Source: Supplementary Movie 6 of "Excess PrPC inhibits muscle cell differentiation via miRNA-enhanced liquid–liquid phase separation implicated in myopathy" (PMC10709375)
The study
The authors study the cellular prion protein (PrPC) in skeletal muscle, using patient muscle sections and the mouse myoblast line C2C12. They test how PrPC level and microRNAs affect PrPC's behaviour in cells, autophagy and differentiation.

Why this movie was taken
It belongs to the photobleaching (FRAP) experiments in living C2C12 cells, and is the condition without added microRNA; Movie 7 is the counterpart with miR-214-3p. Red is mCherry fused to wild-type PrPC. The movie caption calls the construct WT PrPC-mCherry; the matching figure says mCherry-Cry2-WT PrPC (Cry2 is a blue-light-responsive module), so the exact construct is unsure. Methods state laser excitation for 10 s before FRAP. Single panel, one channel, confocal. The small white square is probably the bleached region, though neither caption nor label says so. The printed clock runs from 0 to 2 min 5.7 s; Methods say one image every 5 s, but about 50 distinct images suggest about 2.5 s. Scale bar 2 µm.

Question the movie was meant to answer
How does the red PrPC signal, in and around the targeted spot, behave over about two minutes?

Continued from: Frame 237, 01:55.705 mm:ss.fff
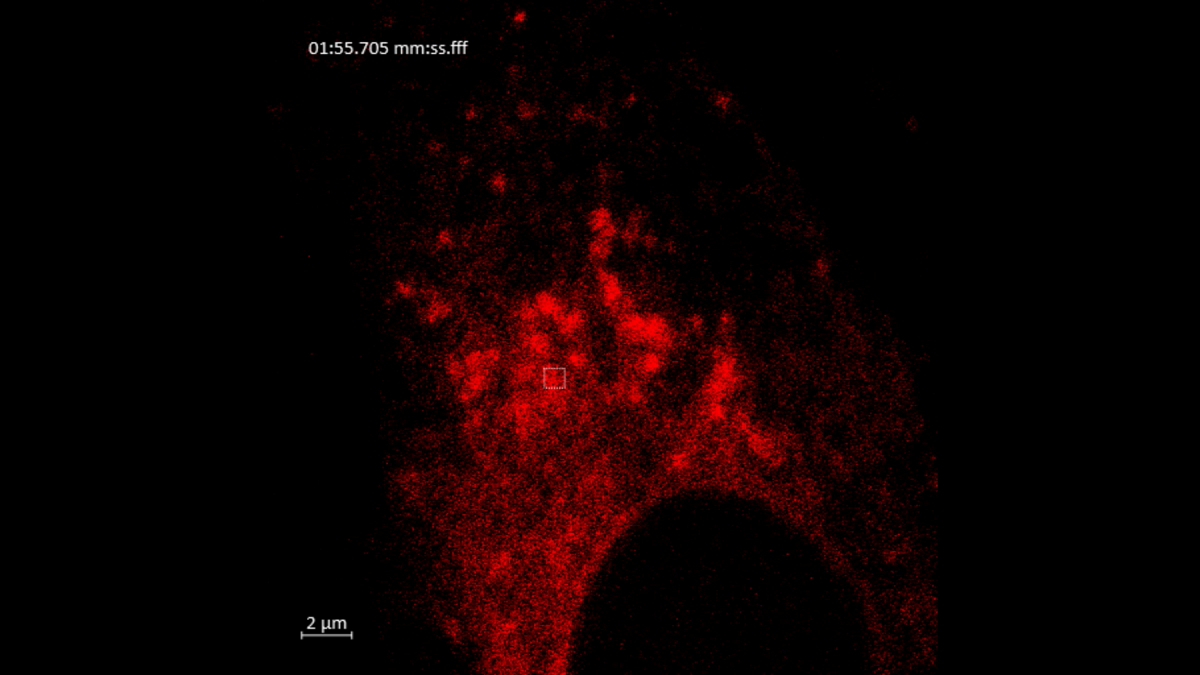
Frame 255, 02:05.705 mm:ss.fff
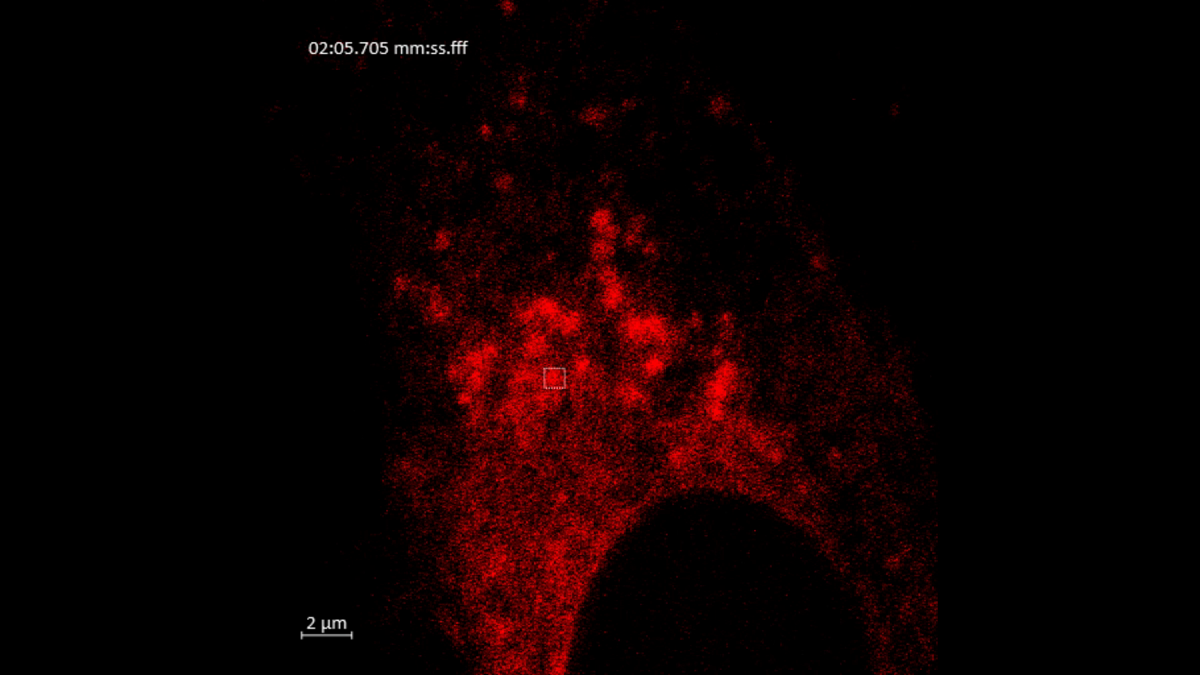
PrPC has returned substantially to the bleached square by the end of the record, with about two-thirds of the lost signal regained at 120.7-125.7 s. A small bright patch now sits in the square, dimmer and smaller than the original. The body toward the opposite arm stays bright and separate beside it, so it is not an evident source. Over two minutes, then, recovery combined an early partial return with a slow phase that roughly levelled off after 90 s. That fits PrPC exchanging between membrane compartments or within a dynamic assembly, and argues against a wholly immobile pool. Movement of a neighbouring body into the square could account for part of the rise.

The compartments around it stay dynamic. Two left-arm bodies now meet in an arch, and the body near the nucleus has turned hazy, both within their earlier cycles. Near the cell edge, one punctum probably moved about 0.7 µm inward within 5 s, then nearly stopped; it may be the one that ran outward shortly before, now reversing. Others barely moved, again fitting brief vesicle runs.

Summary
C2C12 myoblasts normally move PrPC through the ER and Golgi to the plasma membrane and cycle it through endosomes. Here, mCherry-tagged PrPC is largely excluded from the nucleus, forms a diffuse perinuclear pool, probably partly in ER, and concentrates in an arc of Golgi- or endosome-like bodies. Without markers, some could be PrPC assemblies.

Bleaching about halved the displayed signal of one of the brightest patches by 0.7 s, and dimming reached about 0.9 µm from its centre. PrPC signal then returned: about a third of the loss by 15.7 s, half by about 60 s and two-thirds by 120.7-125.7 s, when a smaller, dimmer patch sat in the square.

Unbleached compartments kept moving. The left arm alternated between band and beads (30.7-55.7 s), and a hook on the opposite arm formed and broke twice (15.7-20.7 and 80.7-85.7 s). Flexible, clustered membranes moving through the section explain this better than proven fusion or fission. Peripheral vesicles mostly jostled or paused, with occasional apparent runs of up to about 1 µm.

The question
PrPC at the target recovers partly and gradually. An early return over about 15 s is followed by a slow, noisy rise that roughly levels off after 90 s, while the nearby arc dims by only a few per cent after the bleach. The pool is therefore not wholly immobile, but it refills more slowly than free diffusion across less than 1 µm should allow. Exchange between separate membranes, or turnover within a dynamic assembly, could explain this. In other systems, FRAP of this kind did not distinguish phase separation from binding to clustered sites (PMC9758202), so the recovery alone does not identify a liquid. About 1% of comparable unbleached spots brightened as much when bodies shifted, and signal on the target's nuclear side was strong before the square filled, so a neighbour moving in may contribute. Display scaling, slight saturation before bleaching and 12% whole-cell fading limit the exact mobile fraction and half-time. This movie alone says nothing about the miR-214-3p effect.

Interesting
First, PrPC-rich bodies close to the nuclear envelope, on the arc's far side from the target, were compact at 0 s but hazy by 125.7 s, losing roughly 30-40% of their peak signal against 12% for the whole cell. Imaging bleaching alone is therefore an unlikely cause; focus change or local PrPC redistribution could explain it (low confidence). Fast z-stacks with Golgi and endosome markers would test this.

Second, some peripheral PrPC puncta paused, then appeared to move 0.5-1 µm in differing directions (65.7-75.7 and 105.7-125.7 s), one perhaps running outward and then back. Motor-driven endosomes or secretory carriers could do this (moderate confidence, limited by punctum identity). Faster tracking with Rab markers and nocodazole would help.

Third, the left arm's outer end formed a loop at 90.7 s and separate bodies by 95.7 s. This suggests clustered vesicles or Golgi fragments, but a ring-shaped endosome turning out of focus remains possible (low-to-moderate confidence). Super-resolution imaging or correlative electron microscopy could distinguish them.

